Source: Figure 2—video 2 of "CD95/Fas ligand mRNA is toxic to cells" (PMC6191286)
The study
The authors use lentivirus to express CD95L (Fas ligand, the partner of the death receptor CD95) or mutant versions of it in human cancer cell lines, including lines lacking the receptor, and follow the cells over time.

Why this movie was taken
It is one of four movies made to compare cell morphology. It shows HeyA8 ovarian cancer cells, CD95 knockout clone #11 (no CD95 protein), infected with pLenti-CD95L virus carrying wild-type CD95L. The companion movies show the same clone with empty pLenti virus, and HeyA8 cells with a scrambled shRNA (shScr) or a CD95L-derived shRNA (shL3). Single panel, grey phase contrast, no fluorescent marker shown; the live-cell imaging described in the paper used an IncuCyte ZOOM with a 10x objective. The printed clock runs from day 0, 0:00 to day 6, 20:00; whether zero is plating is not stated for this movie. The file has 257 frames but only about 11 distinct images. Scale bar 300 µm; field 1.70 x 1.27 mm.

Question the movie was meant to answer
What happens to the number, shape and state of these cells over the days after infection with the CD95L virus?

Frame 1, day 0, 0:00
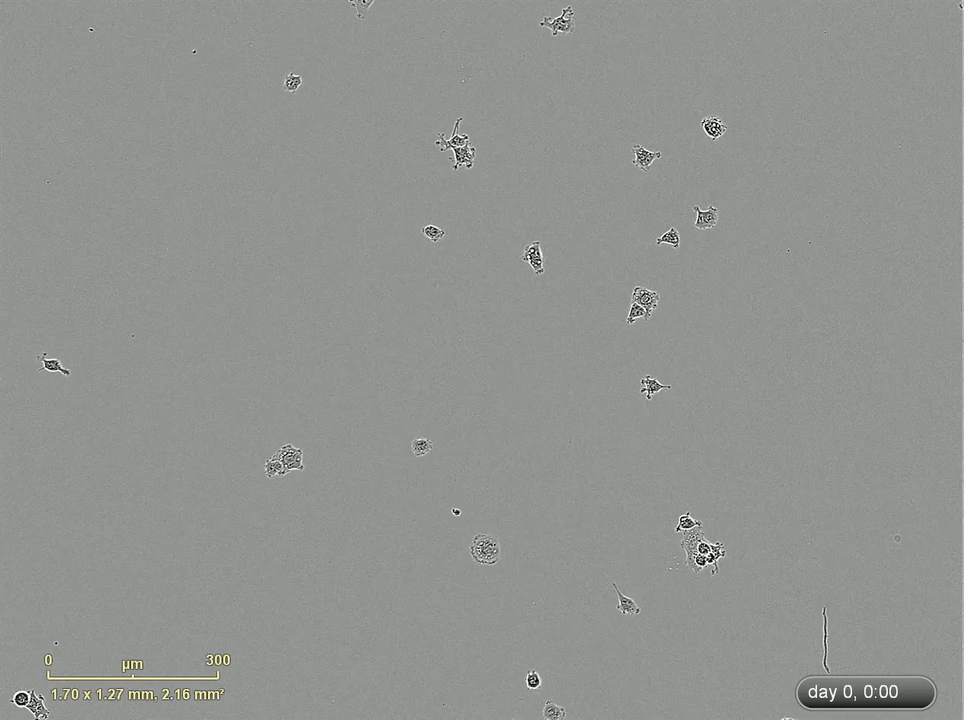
These HeyA8 ovarian cancer cells lack CD95, the surface receptor through which CD95L normally kills. In cells that have it, CD95L binding makes CD95 recruit FADD and caspase-8, and apoptosis follows. Here the lentivirus inserts a CD95L expression cassette into the genome, so the cells should transcribe the mRNA and make the ligand, but the ligand has no CD95 to engage on its neighbours. The experiment therefore asks whether CD95L expression still harms cells by another route. One candidate is the RNA itself: in earlier work, CD95L-derived shRNAs such as shL3 killed cancer cells through RNA interference against survival genes, hence the shL3 companion movie.

At clock zero the population is sparse but mostly attached. Roughly two dozen cells, most about 35 to 50 µm across, sit alone or in small groups with ample room to divide. Many have gripped the substrate with short, pointed protrusions, and some have flattened, so adhesion and the cytoskeleton are working. A few are compact and round, which could mean recent attachment, mitosis or early death; one image cannot separate these. There is no widespread fragmentation. Phase contrast cannot show infection or CD95L expression, so this is the starting point against which growth and shape will be judged.

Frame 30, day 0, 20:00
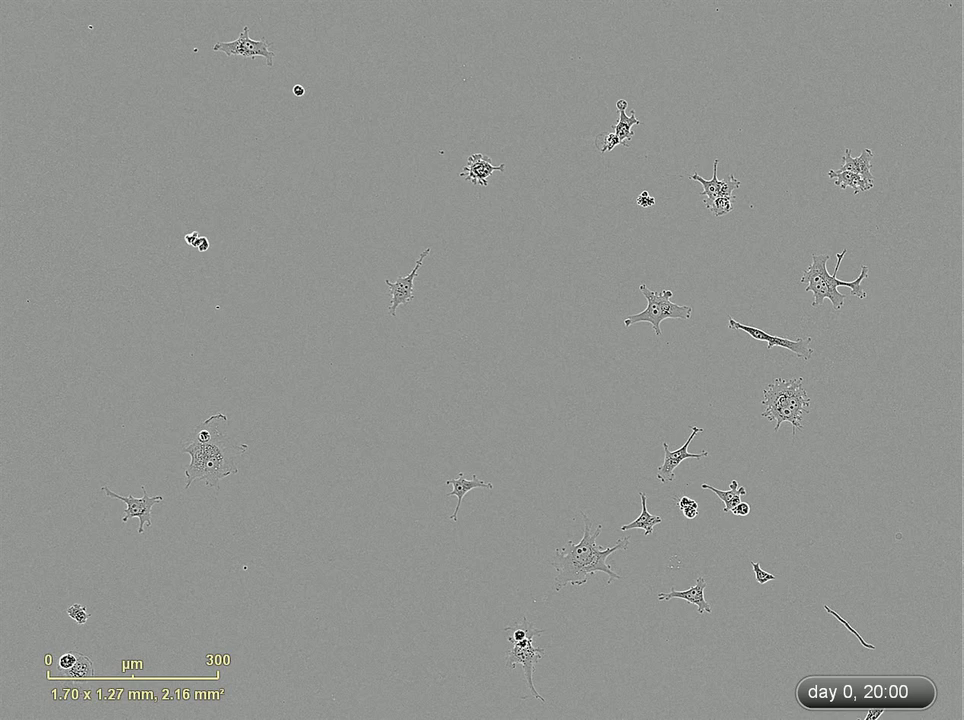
The cells have spread and polarised. Bodies that were mostly 35 to 50 µm across have extended into stars and spindles, some 100 to 160 µm long, with tapered arms and visible nuclei. Actin-driven protrusion with new adhesions at the arm tips would produce this. Most cells had begun to spread within the first 4 hours, so many compact cells at clock zero were still settling. The cells have also crawled between the 4-hourly images, so they are motile.

Number has not grown: intact cells stay in the low twenties. A small star on the right has shrivelled into a dark, lobed body, probably dying, and other dark round bodies have sat on living cells since clock zero. Phase contrast cannot identify the death pathway, though CD95 signalling is an unlikely cause in this knockout. One bright, two-lobed body on the left is different: it was a healthy star four hours earlier, and two equal lobes fit a cell finishing division at least as well as a dying one.

Two or three cells are unusually broad and flat, which could be ordinary spreading or early stress. Lentiviral reverse transcription, integration and expression usually take a day or more, so any CD95L effect may only be starting.

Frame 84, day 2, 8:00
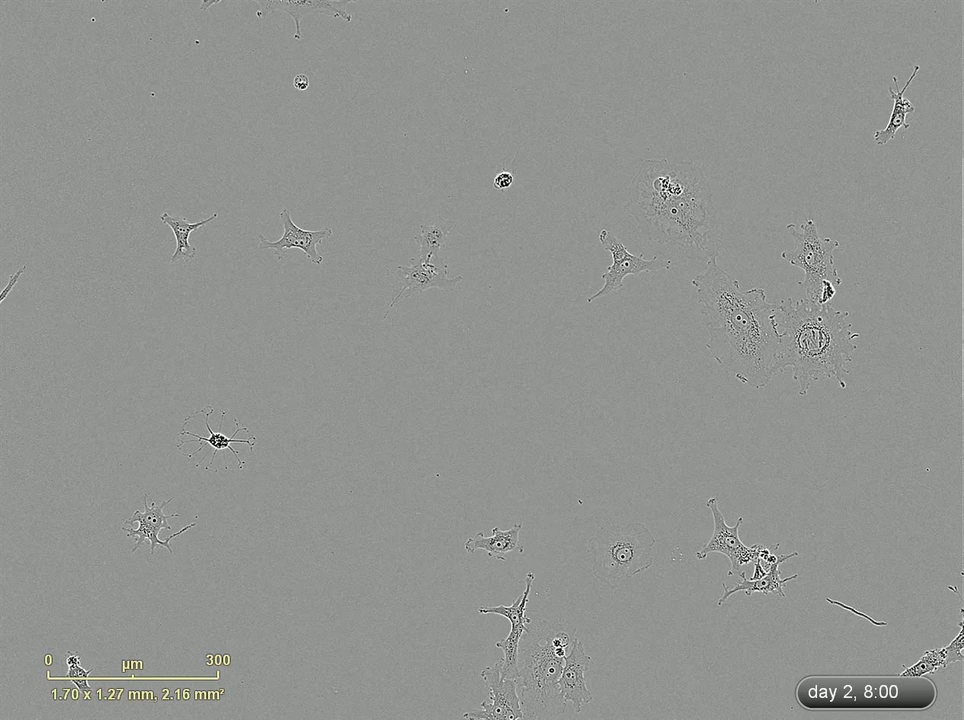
The population has failed to grow over these 36 hours because a few divisions are offset by deaths while several cells enlarge instead. About 25 cells or clumps remain, whereas healthy HeyA8 cells would usually have divided at least once. Some still do: the two-lobed body on the left opened into two star-shaped sisters by day 1, 0:00, and a flat spindle left of centre rounded up at day 2, 4:00 and is now two joined cells. Against this, a star near the upper middle rounded by day 1, 0:00 and shrank into a granular ball that never re-spread. A flat cell on the left contracted by day 2, 4:00 and, four hours later, is a dark body on radial retraction fibres without having split, which favours dying over mitosis.

At least four cells are now very thin and broad, roughly 100 to 230 µm across, with granular cytoplasm gathered around the nucleus. Growth without division, or failed cytokinesis, could produce this, though sparse cells also flatten.

In the companion empty-vector movie, this clone rises from about 40 to about 70 cells by the same clock, so knockout and viral infection alone do not explain the stall. Broad flat cells appear there too, so enlargement by itself is not specific to CD95L.

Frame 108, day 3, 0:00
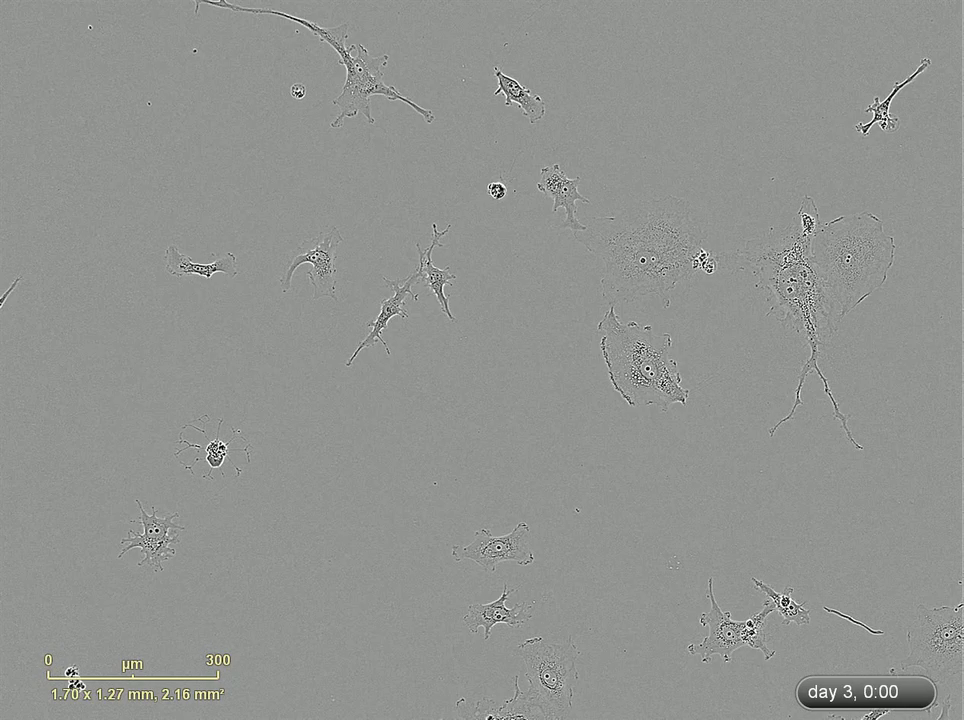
The population remains stalled while surviving cells keep moving and some individuals die. Over these 16 hours the number of intact cells stays in the low twenties, with no sign of overall expansion.

The contracted cell with retraction fibres has neither re-spread nor divided in 20 hours; it is now a lobed, fragmented body, so it has died. A small cell at the lower left has also broken into lobed remnants. Dying cells therefore probably offset some division, though arrest may contribute.

Survivors still remodel their actin and adhesions. The central sisters have stretched into spindles and stay in contact, and one cell trails two arms roughly 170 µm long, suggesting slow rear detachment. Several cells remain very thin and broad, up to about 200 µm, and one multi-nucleolate cell on the right has an especially large nucleus, consistent with growth without division.

In earlier work, death by survival-gene loss appeared roughly 2 to 3 days after a toxic CD95L shRNA was introduced and included an increase in cell size (PMC5689563). Asynchronous deaths on this clock would fit that, but these images do not report RNA interference.

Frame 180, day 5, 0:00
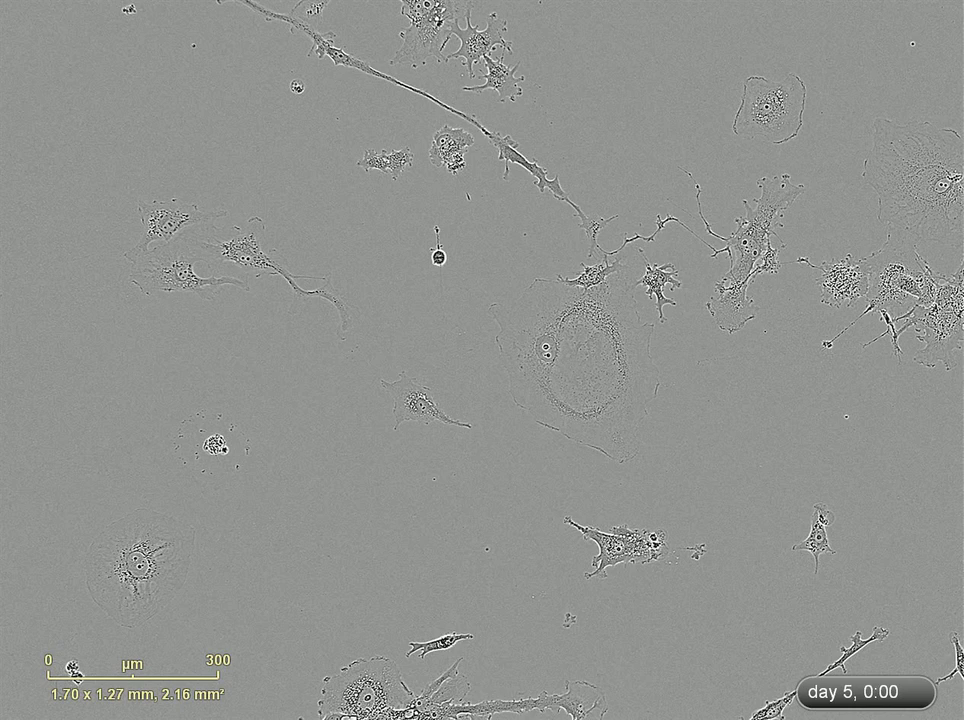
The survivors now follow two courses: compact cells divide, while others grow without dividing. Intact cells number about 30, up from the low twenties. The central sisters became four spindly cells by day 3, 8:00, a star on the left gave two by day 3, 16:00, and a cell that rounded near the top at day 4, 20:00 has been replaced by two stars. A small round body on a stalk, a spindle four hours ago, has a dark bar across it like a metaphase plate, so it is probably dividing. In the empty-vector movie such cells already cover most of the dish.

One flat cell, about 160 by 185 µm at day 3, has become a giant roughly 300 µm across. It keeps one nucleus with two nucleoli, which has widened from about 30 by 40 to 40 by 50 µm, and it never visibly rounded, split or fused. DNA replication without mitosis could make such a probably polyploid cell. Swollen vesicles filled it from day 3, 20:00, then cleared by day 4, 16:00, leaving a ring of granular organelles.

A large many-armed cell on the right broke into several granular bodies joined by strands between day 4, 16:00 and 20:00, perhaps a multipolar division or partial fragmentation. The fragmented cell on the left remains dead.

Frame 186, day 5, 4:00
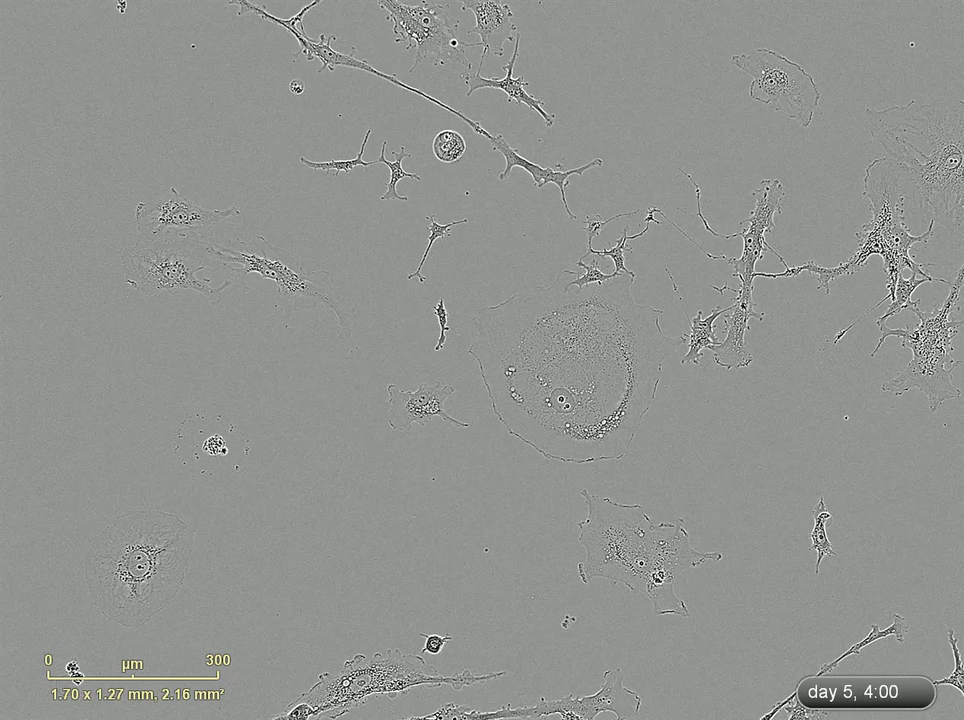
Some of these cells still divide, even as others stay oversized. The small round body on a stalk is gone and two small spindly cells lie along its former position, so it completed mitosis. The two-lobed body nearby has likewise given way to two slender cells, perhaps separating daughters. Beside them, a granular cell has rounded into a sphere about 58 µm across. A nucleus with a nucleolus can still be made out inside it, which argues against mitosis and suggests a cell detaching, perhaps to die. A spindle near the bottom has also contracted, and this one could be entering mitosis or dying.

The giant persists at about 300 µm. Its nucleus has shifted and large vesicles crowd its organelle ring again, as they did a day earlier before clearing. They are probably swollen endosomes, lysosomes or lipid stores, and could reflect stress.

Elsewhere, one small star-shaped cell has apparently crawled about 115 µm, leaving a thin thread behind, and a broad cell below the giant has spread to nearly 250 µm. Motility therefore survives. The fragmented cell remains unchanged.

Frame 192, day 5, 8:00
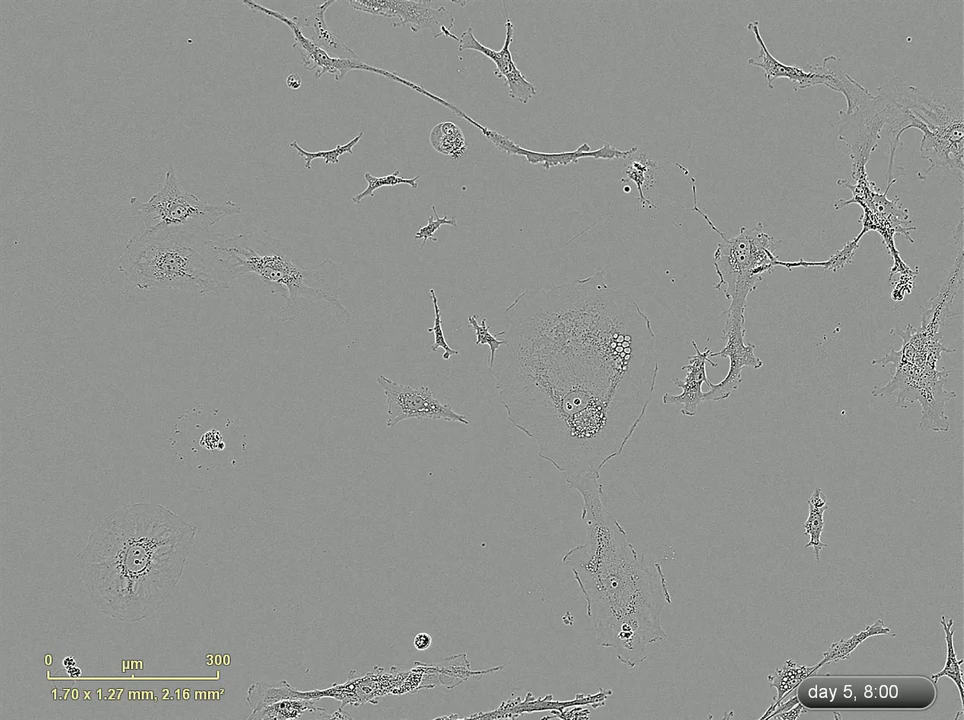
No division is evident in these four hours, and some cells decline while others stay motile. The sphere near the overstretched cell has neither split nor re-spread. It is now paler, with dark granules massed on one side, which favours death. The contracted cell near the bottom has lost its processes and rounded fully, still an ambiguous state.

In the giant, the organelle ring has broken up and swollen vesicles, some about 10 to 15 µm across, now form two clusters, one beside the nucleus. Fusing endosomes or lysosomes could do this. Because similar vesicles came and went in this cell over the previous days, they need not mean that it is failing.

The actin cytoskeleton still works. The small stars above the giant have dispersed, one probably crawling round it, and the broad cell below has extended an arm toward it. A process or small cell in the right-hand cluster has crumpled into dark lobes, perhaps a dying cell.

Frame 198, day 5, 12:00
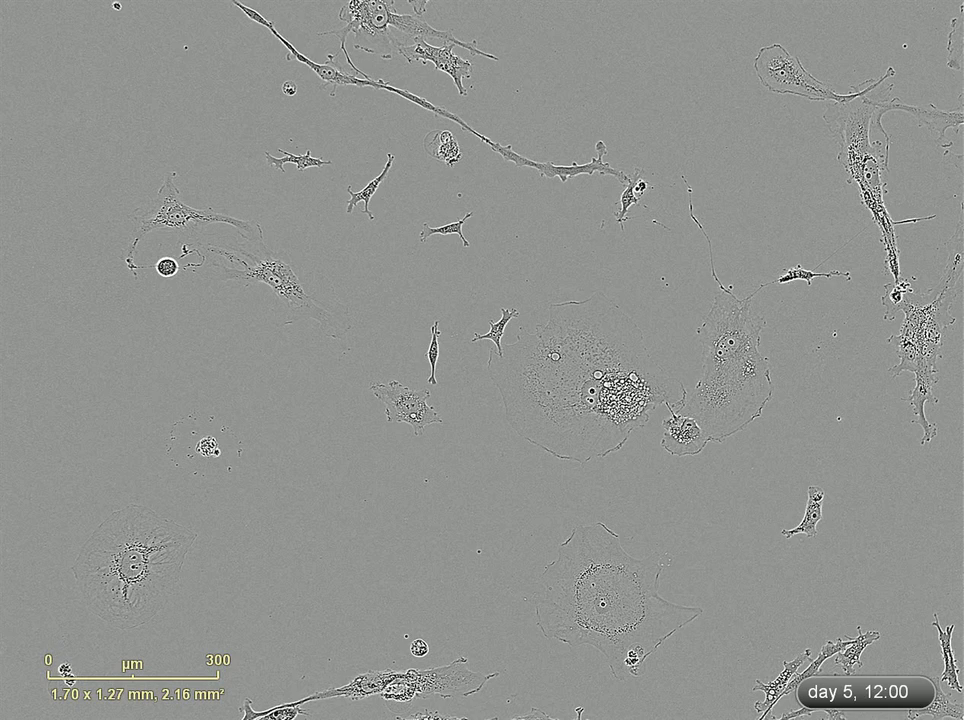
The cells are mostly reshaping rather than multiplying, and the case for death in one of them strengthens. The sphere beside the overstretched cell now has dark granules packed against a pale membrane blister, which makes recovery unlikely. The rounded cell near the bottom has not divided or re-spread either, so prolonged mitotic arrest or death now fits better than normal mitosis. One of the three flat cells on the left has pulled into a sphere about 35 µm across, leaving retraction fibres, and is entering mitosis or dying.

The giant has gathered its vesicles into one mass beside the nucleus. Dynein-driven transport toward the cell centre could do this, so its membrane traffic is still active. The cell below has withdrawn its arm and flattened to nearly 300 µm, with a granule ring around its nucleus, as the giant had.

The right-hand bridge has given way: one cell has spread broadly while a small spindle remains tethered by a thread, either a separating cell or a cytoplasmic fragment. The small stars still crawl, but their number is unchanged.

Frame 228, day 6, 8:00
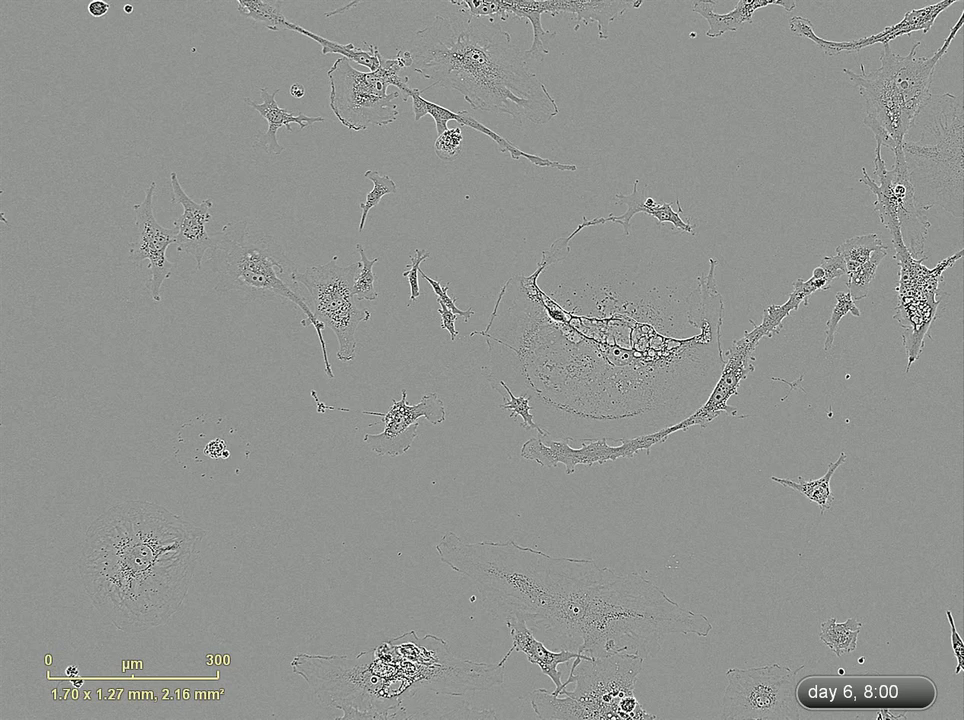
The survivors keep enlarging and some become vacuolated, with limited division. About 35 to 40 cells are present, a slight gain in 20 hours. On the left the small rounded sphere had become two adjacent cells by day 5, 16:00, and both have since spread, so it was in mitosis. The rounded cell near the bottom stayed unsplit through day 5, 20:00 and then disappeared, and the blistered sphere beside the overstretched cell never recovered; both have probably died.

The giant is deteriorating. Its vesicles enlarged in a mass beside the nucleus, merged by day 6, 4:00 into a few big chambers, and now form a band of dark-walled compartments across the cell. One nucleus with two nucleoli persists, while the surrounding cytoplasm has thinned to scattered granules. Vesicle fusion plus cortical contraction could do this. Large vacuoles also crowd a broad cell near the bottom and one in the right-hand cluster.

The cell below the giant has lost its granule ring and stretched to about 470 µm, so actin remodelling continues. The giant's flat neighbour has elongated into the long cell that now curves round it. Flat vacuolated cells, including a giant with a granule ring, also occur in the empty-vector movie, so vacuoles alone do not mark CD95L toxicity.

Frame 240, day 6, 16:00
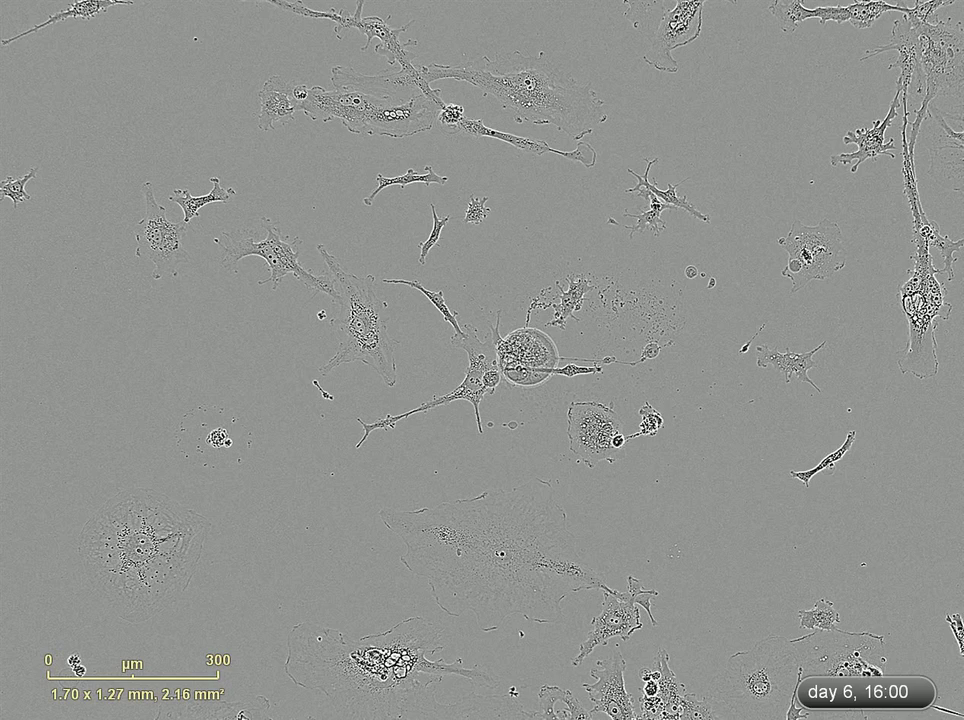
The giant has lost its grip and collapsed, the clearest failure of a single cell so far. At day 6, 12:00 it was still a vacuolated sheet, though it had pulled off part of its footprint and left granules behind; within the next four hours it drew into a sphere about 105 µm across, trailing threads and beads. Loss of adhesion while actomyosin still pulls would do this. A rounded compartment that looks like the nucleus with its two nucleoli remains visible inside, which favours detachment and early death over mitosis, although the outline is still smooth, so the membrane has probably not ruptured.

The long cell that curved round the giant has contracted too. At 12:00 its body was a bright, compact oval on a taut thread; in its place now lie a spread granular cell and a dark, lobed body joined by a beaded thread. An unequal or failed division, or a cell torn into a living and a dying part, could give this.

Large vacuoles persist in the bottom cell and the right-hand cluster, and a row has appeared in a broad cell at the top.

Small cells still crawl, and the flat cell below has re-spread to nearly 400 µm. Enlargement followed by delayed death resembles the swelling and mitotic-catastrophe-like death described for CD95L-derived RNAs (PMC5689563), but this giant was never seen to enter mitosis and the movie does not report the cause.

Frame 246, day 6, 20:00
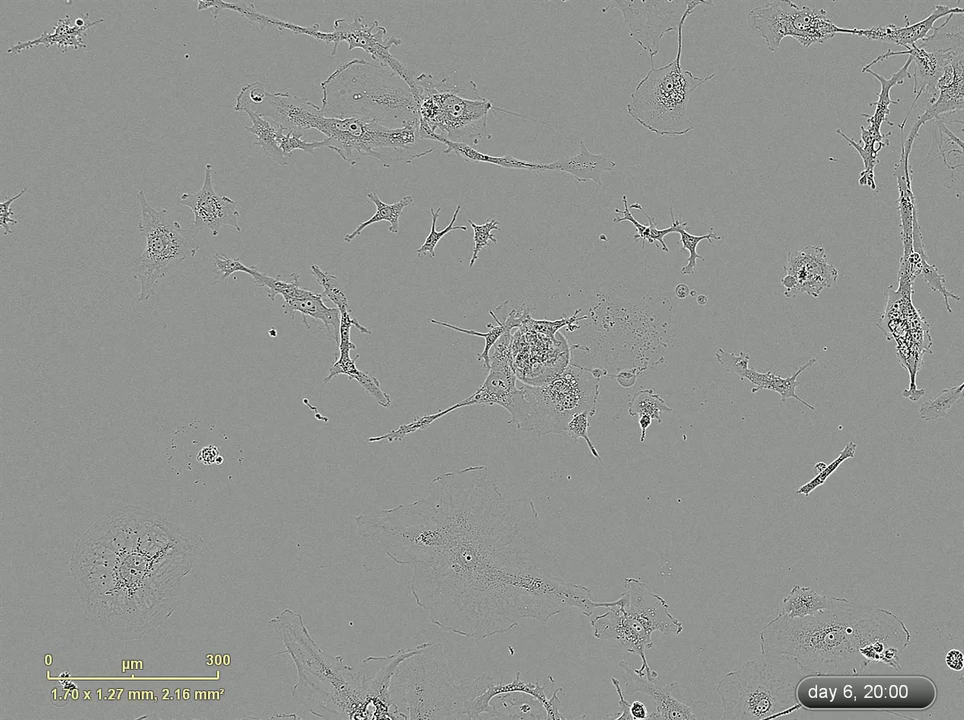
The collapsed giant is probably progressing toward death, while its neighbours show that other cells can recover. The giant remains a sphere about 100 µm across and has not re-spread. Its contents have coarsened into clumps, its nucleus can no longer be picked out, and its bright rim has faded, which fits internal breakdown and perhaps a leaking membrane, though overlapping cells partly hide it.

The granular cell left by the long neighbour has apparently crawled against the giant, and its lobed partner has put out a thin fringe, so at least the former is alive. The large vacuoles in the top and right-hand cells have shrunk markedly, so vacuolation can be reversible and is a weak sign of deterioration. A broad upper cell has contracted from over 300 to about 140 µm, leaving a retraction fibre.

About 40 to 45 cells are present, counting overlapping ones. Over nearly seven days this is less than one net doubling, with cells covering about a quarter of the field despite absent CD95. The same clone with empty vector is confluent at this clock, so neither the knockout nor infection with empty virus explains the failure to expand; CD95L RNA toxicity would fit, though the movie does not identify the active molecule.

